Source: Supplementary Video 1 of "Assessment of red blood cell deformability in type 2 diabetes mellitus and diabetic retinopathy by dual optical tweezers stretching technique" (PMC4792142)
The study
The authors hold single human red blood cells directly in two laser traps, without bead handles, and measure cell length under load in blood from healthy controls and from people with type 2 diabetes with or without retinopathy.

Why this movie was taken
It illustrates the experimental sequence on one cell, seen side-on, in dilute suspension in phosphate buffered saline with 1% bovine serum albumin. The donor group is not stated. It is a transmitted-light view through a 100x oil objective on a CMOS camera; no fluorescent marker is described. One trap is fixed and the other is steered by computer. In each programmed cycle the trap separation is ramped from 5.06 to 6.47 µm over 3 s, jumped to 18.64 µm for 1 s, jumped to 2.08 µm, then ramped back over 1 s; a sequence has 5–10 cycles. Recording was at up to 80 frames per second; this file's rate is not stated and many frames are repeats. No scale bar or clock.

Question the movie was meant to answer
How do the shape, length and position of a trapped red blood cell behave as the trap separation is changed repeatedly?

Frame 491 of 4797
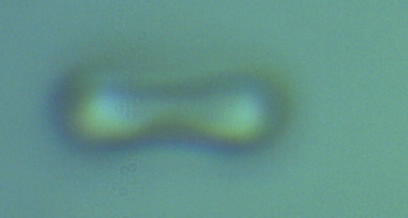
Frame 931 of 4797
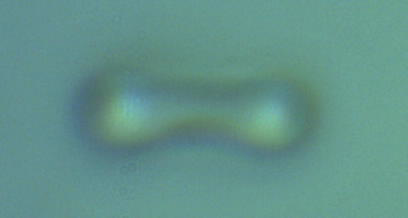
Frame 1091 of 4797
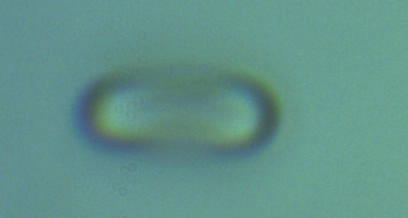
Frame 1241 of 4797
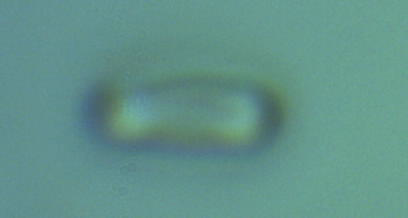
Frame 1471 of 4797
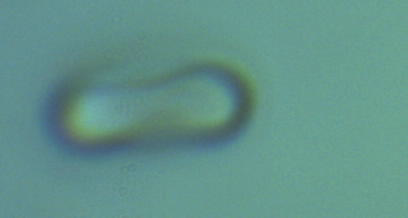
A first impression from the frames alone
Release has two speeds: a fast whole-cell jump followed by slow shortening. In the frames, the whole dumbbell jumps about a tenth of its length within some 8 frames in the first cycle (by 489), with little shortening. The far rim then draws in gradually over roughly the remaining 75-frame single-trap phase. The fast jump shows that drag on the cell body does not by itself impose a 1 s delay. The notes cite a recovery constant near 0.14 s for stretched membrane elsewhere, so most recoil should finish early if the phase lasts its nominal 1 s. Rim contrast sharpens over the same slow period. Inference: reorientation or settling along the beam sets the slow phase, or this cell has an unusually slow viscoelastic or bending recovery. The movie cannot choose between them.

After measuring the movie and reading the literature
Released red cell jumps fast, shortens slowly
In ten of ten releases of one red blood cell from one of its two laser traps, the cell slid sideways within about a fifth of a second but went on shortening for most of the next second, and in nine of ten it was still visibly long when it was caught again.

The tests that would decide the cause (trap power, viscosity, crosslinking, depth imaging, other cells) cannot be run on this file. What follows concerns one cell released ten times.

A red cell held by two laser spots is stretched and one spot is then moved away. The first reader saw two speeds, and that is present in 10 of 10 releases. Within 16 frames the near rim moves 22-26 px and nearly stops, while the far rim moves 27-36 px with it. Mean length drops only from 213 to 206 px. Over the next 60 frames or so the far rim draws in, with an equivalent time constant of about 55 frames. Three programmed intervals put the file at about 75 frames per second (inferred), so the jump takes at most 0.2 s and the slow constant is about 0.7 s. A 0.14 s exponential fails in 10 of 10. Neither of the reader's refutation conditions is met. The exact curve shape is unsettled: a line wins in 10 of 10 by one length measure but 5 of 10 by another.

The jump has a likely ordinary cause. A published model says one beam holds a red cell by its thick rim, 1.95 um off centre. Losing the other trap should slide the cell about 1.3 um, which matches at a plausible scale, although there is no scale bar.

The slow part remains ambiguous, as the reader said. In-plane tilt (2-15 degrees) is too small to shorten the cell. Focus-matched frames leave a 14-26 px excess in 10 of 10 cycles from 32 frames on, but none at 16-24 frames, so focus may contribute. Apparent extension of 24-26% exceeds every index in the paper, and release does not retrace loading. Returning the second trap speeds shortening in the three most incomplete cycles (3 of 3) but not across all ten (p=0.56), and cycle 10 finishes unaided. I favour axial and postural recovery with little elastic recoil (50%), over slow bending or viscoelastic recovery (30%) and focus-made length (20%).

The paper says the cell relaxed to its initial length during the hold. Its eight figures show no time course. In this cell, 24% of the extension remains on average and nine of ten releases are incomplete. That is a modest caution about taking recovery times from directly trapped cells. Fast-then-slow recovery is known from confined cells (PMC5324053), so this is a new case of a known kind.

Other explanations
Slow intrinsic viscoelastic or bending recovery (about 30%). For: release frames 32 or more frames after release are longer than focus-matched rest/loading frames in 10/10 cycles (14-26 px); cycle 10 finishes unaided; PMC5324053 reports 0.1-3 s after short loading. Against: that paper finds about 0.1 s after 5 s loading; recapture seems to speed the three most incomplete recoveries; no steady slowing over cycles (first 80, last 33 frames). Not tested: stiffness or viscosity dependence.

Length made by focus (about 20%). For: the stretched state is strongly defocused; lobe spacing stays at 135-139 px for about 56 frames while dark-rim length falls from 213 to about 191 px; at 16-24 frames after release, focus-matched frames show no length difference (204.4 against 204.0 px). Against: the 10/10 matched difference later, although matches are loose (z-distance about 1); in early loading and back-ramp sharpness changes with almost no length change, and just after release length falls with almost no sharpness change.

In-plane tilt foreshortening (rejected): 13.6 degrees shortens by at most 3%.

Out-of-plane tilt alone (unlikely, included in the postural family): would take a relaxed cell below rest length and make it rebound at recapture; only cycle 10 rises, by about 3 px.

Whole-cell sideways drag or a wrong clock (rejected): jump <=0.2 s; three programmed intervals agree on about 1 s for the phase.

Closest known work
Nearest for the fast part: PMC9867239 (passages opened), a static, rigid-cell ray-optics model using this paper's trap spacing. Same: off-centre rest position in one beam, weak axial hold, free rotation about the beam in one beam and restored alignment in two. Differs: no release dynamics, no deformation.

Nearest for the slow part: PMC5324053 (passages opened), red cells released from a microchannel: elastic jump, then recovery of 0.1-3 s for loading up to 120 s and about 10 s after longer loading. Same: fast then slow, overlapping 0.7 s. Differs: fast part is shape, not translation; no trap.

PMC9029388 (passages opened): cell escapes a moving trap and relaxes; no recovery fit in the passages, 10 fps. PMC13406642 (passages opened): review with single-exponential recovery formula and prolonged relaxation after repeated stretching. PMC7998599 (passages opened): folding and recovery on switching the trap off. PMC7140472 (opened): no match for the recovery terms.

What is left as new: only the measured separation of sideways jump and slow apparent shortening in one directly trapped cell, and its incompleteness at 1 s.

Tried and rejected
Exact repeats among kept frames: none. Ghosting from frame blending at a half-complete jump: none seen at frame 937. Rotation against shortening: Spearman 0.42, p=0.23, n=10. A single 0.14 s exponential: rejected in 10/10. My claim that shortening is linear: dropped, because half-depth length supports it in only 5/10. My claim that length passes through recapture unaffected: dropped, because pooled rates hide a speeding-up in the three cycles with most left; the opposite claim, that recapture always completes the shortening, also fails (7/10, p=0.56). Progressive slowing with cycle number: not seen. Fast time constant: not resolvable at 8-frame sampling. Searches for two-speed release of directly trapped red cells found no match, but cover only open PMC titles and abstracts.

